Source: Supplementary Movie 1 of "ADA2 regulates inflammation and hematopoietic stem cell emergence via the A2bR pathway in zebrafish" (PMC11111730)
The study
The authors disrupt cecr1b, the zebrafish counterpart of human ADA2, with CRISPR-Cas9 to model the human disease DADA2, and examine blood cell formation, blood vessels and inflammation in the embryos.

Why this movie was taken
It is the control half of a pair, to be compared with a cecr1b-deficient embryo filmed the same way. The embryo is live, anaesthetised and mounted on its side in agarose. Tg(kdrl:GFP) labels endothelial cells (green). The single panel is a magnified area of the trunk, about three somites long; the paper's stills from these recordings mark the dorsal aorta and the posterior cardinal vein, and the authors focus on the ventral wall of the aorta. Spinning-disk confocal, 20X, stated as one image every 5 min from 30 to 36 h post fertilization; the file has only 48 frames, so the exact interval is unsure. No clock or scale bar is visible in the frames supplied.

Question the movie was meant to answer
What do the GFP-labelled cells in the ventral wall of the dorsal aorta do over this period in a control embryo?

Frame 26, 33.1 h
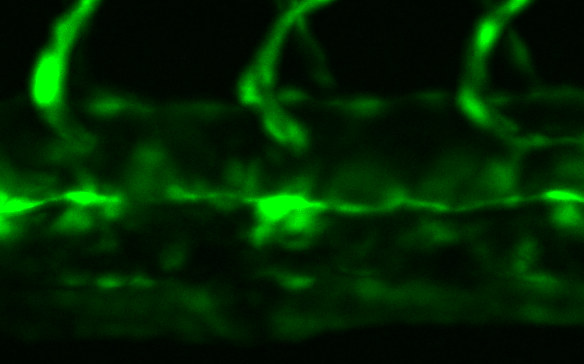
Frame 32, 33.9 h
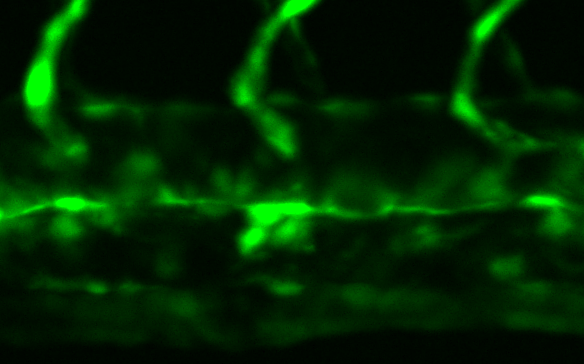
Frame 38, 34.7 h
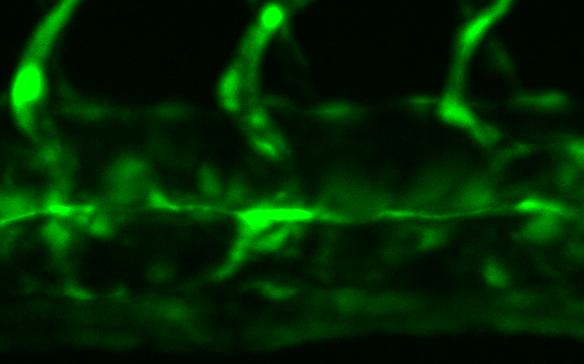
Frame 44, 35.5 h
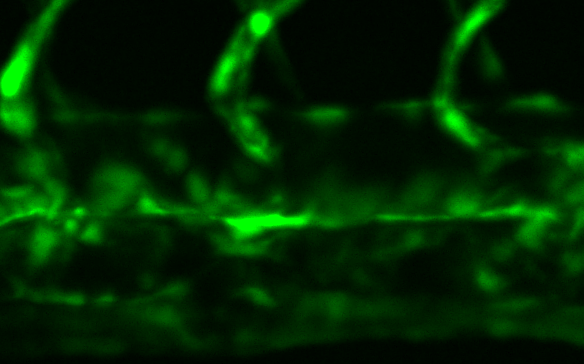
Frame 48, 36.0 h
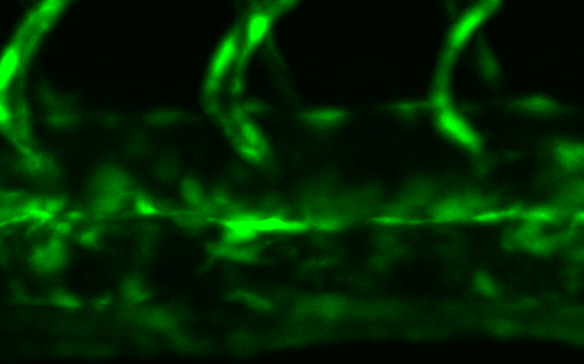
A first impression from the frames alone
A bulge and long process withdraw: possible reversible or aborted exit, with the far end left behind. Frames: a lobe grows from the candidate, draws into a tapering process by 34.4-34.7 h, becomes a thread by about 35.2 h and then loses its link. Its far end stays on the lower row while the floor cell flattens and lengthens. Knowledge: emerging cells can extend large protrusions before exit. Inference: an endothelial cell may probe the vein side and return, shedding part of its process. That would matter when counting emergences from bulges alone. A neighbouring cell crossing the gap would look the same.

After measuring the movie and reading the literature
Budding aorta cell parts from a thin piece
In one normal zebrafish embryo, the bulge the authors mark as an emerging blood stem cell is drawn into a thread that parts: a small dim piece is left near the vein while the main bright cell pulls back and stays in the aorta floor, so no whole cell is seen to leave.

This is one event, at one site, in one embryo, in one colour. Which cell owns the thread, and whether it is a blood stem cell in the making, could not be tested.

In the aorta floor beneath the middle vessel a lobe grows downward from about frame 21. By frame 37 it has been drawn into a tapering process toward the vein side. Two things then happen together. The bright inner edge falls back from 64 to 35 px along the process between frames 37 and 43, while a dimmer front runs out to about 113-117 px. The thread between them fades to background at frames 43-44. A bright, flatter and slightly longer cell is still in the floor at the end. The first reader's description therefore holds, except that the outgrowth began earlier.

My first draft said the outer piece keeps moving. The further test says otherwise: its peak stalls at 108-114 px from frame 41 to 45, and the later jump coincides with a dim round cell that was already there. The reader's 'left behind' is right for those frames.

Does the cell withdraw? The inner edge recedes before the link is lost, so this is more than recoil. The piece left outside has about 11% of the lobe's measured signal. Against this, the floor cell does not regain bright area, the region loses 19% of its signal while the vein and roof hold, thinning can shift a brightness edge, and a nearby spindle loses some sharpness. Saturation prevents a closed account. I put a withdrawn or incomplete exit with a parted tip at about 40%, release of a small thin cell at 25%, loss from the imaged depth at 20%, and a neighbouring cell at 15%.

The other movie, a mutant, shows no such thread in the one embryo filmed: a compact body leaves and becomes dots within frames. At a second site in the control, a compact body drops at frame 40 and comes partly back; it is not a clean exit to compare with.

The paper marks this very cell as its example of normal emergence, ending with the process still attached, and reports broken, abortive events only in mutants. Published work describes large extensions and a narrow foot before release (PMC6105311). There the body ends outside; here the bulk stays inside. What remains new is this single control case. Full-depth, unsaturated imaging of single labelled cells would decide it.

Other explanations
1. Release of a small thin cell or of a cell on a narrow foot (about 25%). FOR: outer front advances to f41; extensions and a narrow foot are published; the tip shifts and later looks rounder. AGAINST: tip is small, dim and stalled at f41-45; later rounding coincides with an overlapping cell. 
2. Most of an exiting cell left the imaged depth or entered flow (about 20%). FOR: -19% regional signal; uneven trunk shift; a nearby spindle loses about 18% of sharpness. AGAINST: gradual loss; vein and left row keep their sharpness; no rounded body seen leaving. 
3. A neighbouring or venous endothelial cell crosses the gap (about 15%). FOR: one-colour label, split lobe. AGAINST: bright material advances from the floor side. 
4. Macrophage removal of the tip: overlap with a dim round cell at f46-48 would fit; no marker, untested. 
Pure artefact is rejected.

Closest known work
Nearest: PMC6105311 (opened): 48 hpf zebrafish; large membrane extensions hours before exit, a transient narrow foot tied to the aorta floor, then free amoeboid migration; bursting when flow or myosin is disturbed. Same: extensions toward the vein and a narrow link. Differs: there the body leaves; here the bulk stays in the floor and a small piece is outside. 
PMC11136496 (opened): two emergence types; unclassified small cells in morphants that 'may represent abortive emergences'; no thread parting in the passages read. 
PMC12936188 (opened): cites runx1 loss as causing abortive EHT. 
PMC8085226 (opened): bursting on exit when flow or mechanosensing is disturbed. 
PMC8539454 (opened): review; no-flow exits turned to the lumen. 
PMC9524573 (opened): macrophages take small portions of HSPCs in the CHT. 
Kissa and Herbomel 2010 was not opened. LEFT AS NEW: one control-embryo case in which the outgrowth parts while the bulk remains.

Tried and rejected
Withdrawn after re-checking: (a) that the tip keeps moving after parting; it stalls at f41-45 and then overlaps another cell. (b) That the left body is a clean exit to compare with: at f40 it lies at row 236 with a dim gap (65) to the floor, but from f41 the gap is brighter (97-132) and the body is back at rows 225-234, still in the gap at f48. It cannot serve as a positive control for exit. (c) That the stub's recession is just recoil: it begins before parting. 
Rejected as full causes: bleaching, repeated frames, drift. Slight local defocus is not excluded. 
Failed test: signal budget, because of saturation and unknown depth. Difference-based tracking merged with the lobe up to f42, so direct thresholds were used. 
Searches on reversed or aborted emergence gave no direct match; this covers open papers' titles and abstracts only.

